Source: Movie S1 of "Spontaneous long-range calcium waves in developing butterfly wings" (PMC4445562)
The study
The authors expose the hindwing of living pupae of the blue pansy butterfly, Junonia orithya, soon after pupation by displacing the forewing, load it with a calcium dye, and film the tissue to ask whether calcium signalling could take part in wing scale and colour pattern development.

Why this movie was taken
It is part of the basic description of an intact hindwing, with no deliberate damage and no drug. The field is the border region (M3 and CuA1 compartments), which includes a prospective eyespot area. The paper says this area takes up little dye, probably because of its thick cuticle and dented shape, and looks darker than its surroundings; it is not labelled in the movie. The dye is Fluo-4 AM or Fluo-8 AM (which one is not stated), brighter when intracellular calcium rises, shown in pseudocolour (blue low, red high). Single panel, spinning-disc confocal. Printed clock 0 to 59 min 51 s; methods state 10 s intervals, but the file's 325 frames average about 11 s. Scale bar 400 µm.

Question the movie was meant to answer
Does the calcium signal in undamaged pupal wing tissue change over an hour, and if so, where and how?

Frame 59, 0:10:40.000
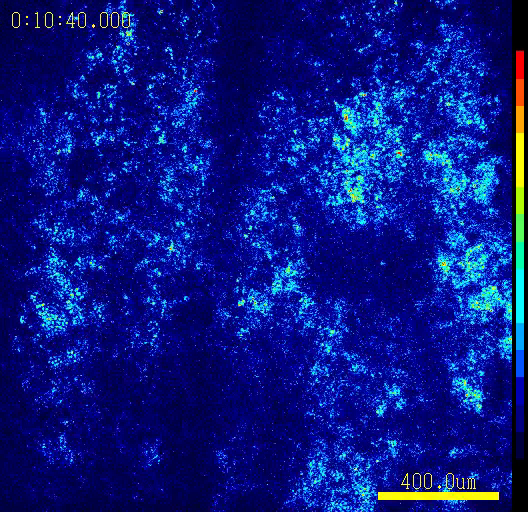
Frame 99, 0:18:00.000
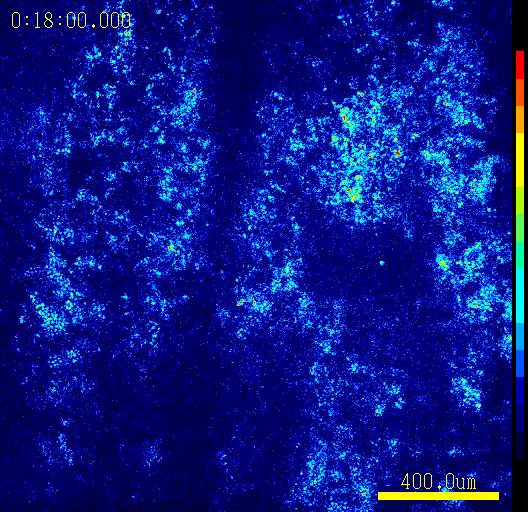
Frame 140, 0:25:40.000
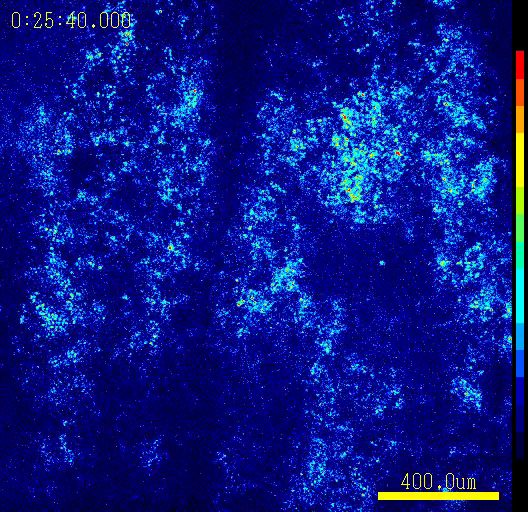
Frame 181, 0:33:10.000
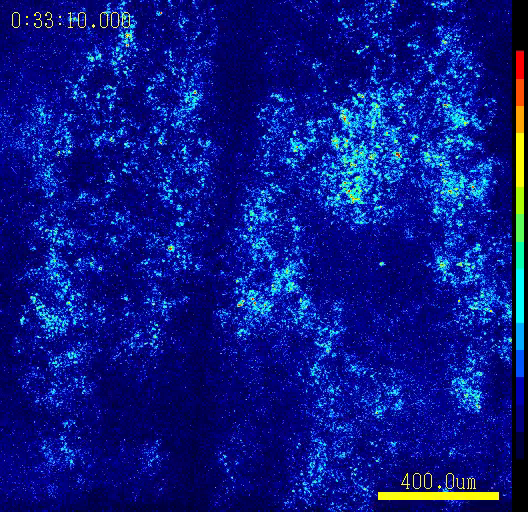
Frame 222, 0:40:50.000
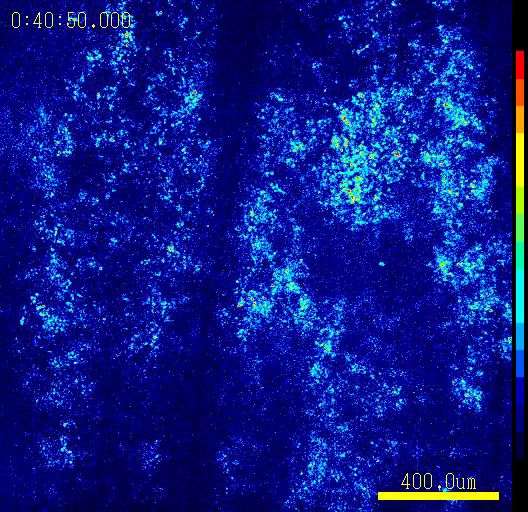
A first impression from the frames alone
The poorly loaded possible eyespot area appears to rise first in three successive waves. Seen: near 19:50, 26:30 and 33:40 a faint rise starts in the dim area or at its edge before the rims, and fronts then move outward. Established: waves from the prospective eyespot focus have been reported in this species (PMC11856899). Inference: cells of a known patterning organizer may also be calcium initiators. The signal here is faint, so an earlier trigger below detection or on the flanks remains possible. A group on the weaker-half flank had already risen near 18:15 before the first of these.

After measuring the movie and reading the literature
Dim eyespot area carries waves, rarely starts them
In one living butterfly pupal wing, calcium waves crossed the faintly stained area marked as the future eyespot eight times in an hour, and only one clearly began there; five came in from neighbouring tissue, including two of the three the first reader picked out, and two could not be decided.

What cannot be decided comes first. There are no raw data, no second animal showing this region and no perturbation of it, so cause and organiser function are untested. One test leans against my reading: at the strictest threshold the dim area holds more apparent start sites than most random boxes (2-6% match it), although there is no excess at two looser thresholds.

The dim area is the one the authors mark as the prospective eyespot. Its faint signal is real. After converting colours to levels, the centre rises near 19:50, 26:35 and 34:00 by about 4 levels over noise of 0.3-0.4, and the authors' own trace shows the same peaks. In each wave the centre precedes the bright group above it by about two frames. This is what the first reader saw.

The conclusion fails once every side is compared: the dim area is clearly first in 1 of the 3 waves. Wave 1 begins at its lower edge (frame 106.0), then reaches the tissue below (109.2), the core (109.5), the top rim (111.8) and the left rim (113.9). A flank patch about 300 um away was active a few frames earlier, without a visible link. Wave 2 is on the left rim at 138.9 and in the core at 145.5; the left part of the dim area could not be timed. Wave 3 moves from the left far flank (177.2) through the left rim (178.3) and dim left (183.1) to the core (185.1). Its speed, near 4.7 um/s by my arithmetic, lies within the paper's 1-10 um/s.

Over the hour, 1 of 8 crossings clearly starts inside or at the edge, 5 of 8 have outside tissue first, and 2 (near frames 244 and 313) are undecided. As a positive control, the filtering shows the ring around the wound in Movie S6.

My inference, for this wing and this hour only, is a weakly stained but conducting area in a sheet with shifting start points. Fly wing discs also vary in where waves start. A second ignition in wave 2 remains possible.

The paper already titles the movie as waves 'from the prospective eyespot area', suggests emission by the organiser, places origins at the immediate periphery and says many could not be found. Its drawing of wave 2 puts one start on the left flank. What is left as new is the ranking and a single timed event, which cannot establish a pacemaker.

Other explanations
(1) Dim area as a repeated initiator (first reader). For: wave 1, possibly ~244 and ~313 (at most 3 of 8), strict-threshold excess. Against: 5 of 8 outside first, 2 of the 3 named waves. About 10%.
(2) Flank event and a separate ignition in the dim area in waves 2 or 3. For: weak stretch in wave 2, wave 3 trace at 1.6. Against: wave 3 order and apparent speed of about 4.7 um/s, within the paper's 1-10 um/s. About 7% as the main account; open for wave 2.
(3) Dim trigger below detection in waves 2 and 3. Against: wave 3 starts on the far flank, 8 frames before the core. About 3%.
(4) Wave 1 itself carried unseen from the left flank: the 101-105 patch is about 300 um away and would need about 6 um/s, allowed by the paper. No connecting path is seen in map or kymograph, but it is not excluded. If true, 0 of 3.
(5) Optical spill-over. Against: wave 1 precedes its rims; spatial order inside the area; authors' trace agrees. Under 3%. No direct optical control exists.

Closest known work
Nearest: PMC4445562 (opened; source), same movie, dim area plotted and the same organiser suggestion made; left as new is only the onset ranking (1 of 8 clear inside start, 5 of 8 from outside) and one timed start at the lower edge. PMC11856899 (opened, passages): cites earlier work for waves from the eyespot focus; its own data are wounds, so it is not independent support. PMC5317010 (opened, passages): fly wing discs, waves from small sub-regions, often repeating in one disc but varying between discs; different insect, genetic sensor. PMC13255644 (opened, passages): proposes buckling triggers calcium waves; cites the source. PMC5240560 (opened, passages): J. orithya forewing focal cells, calcium not examined. PMC5644175 (listing only): calcium-signalling genes associated with eyespots.

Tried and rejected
Cross-correlation puts most rims 2-8 frames after the dim centre, which favours the claim; rejected because it averages unlike waves and peaks low for left and right rims (0.42, 0.22). Concentric-ring medians also look centre-first, for the same reason. Block fits failed for ~313, hence the ROI fits in a check. Some ROI fits failed (left far wave 2; right rim waves 1, 3, ~244, ~313; left rim ~70, ~313). The first start-site count stopped at frame 300 and had no random boxes; replaced by a check, which shows the strict-threshold excess. Artefacts considered: drift, duplicated frames, constant bright speck (masked in ROI fits only), colour steps, spill-over.

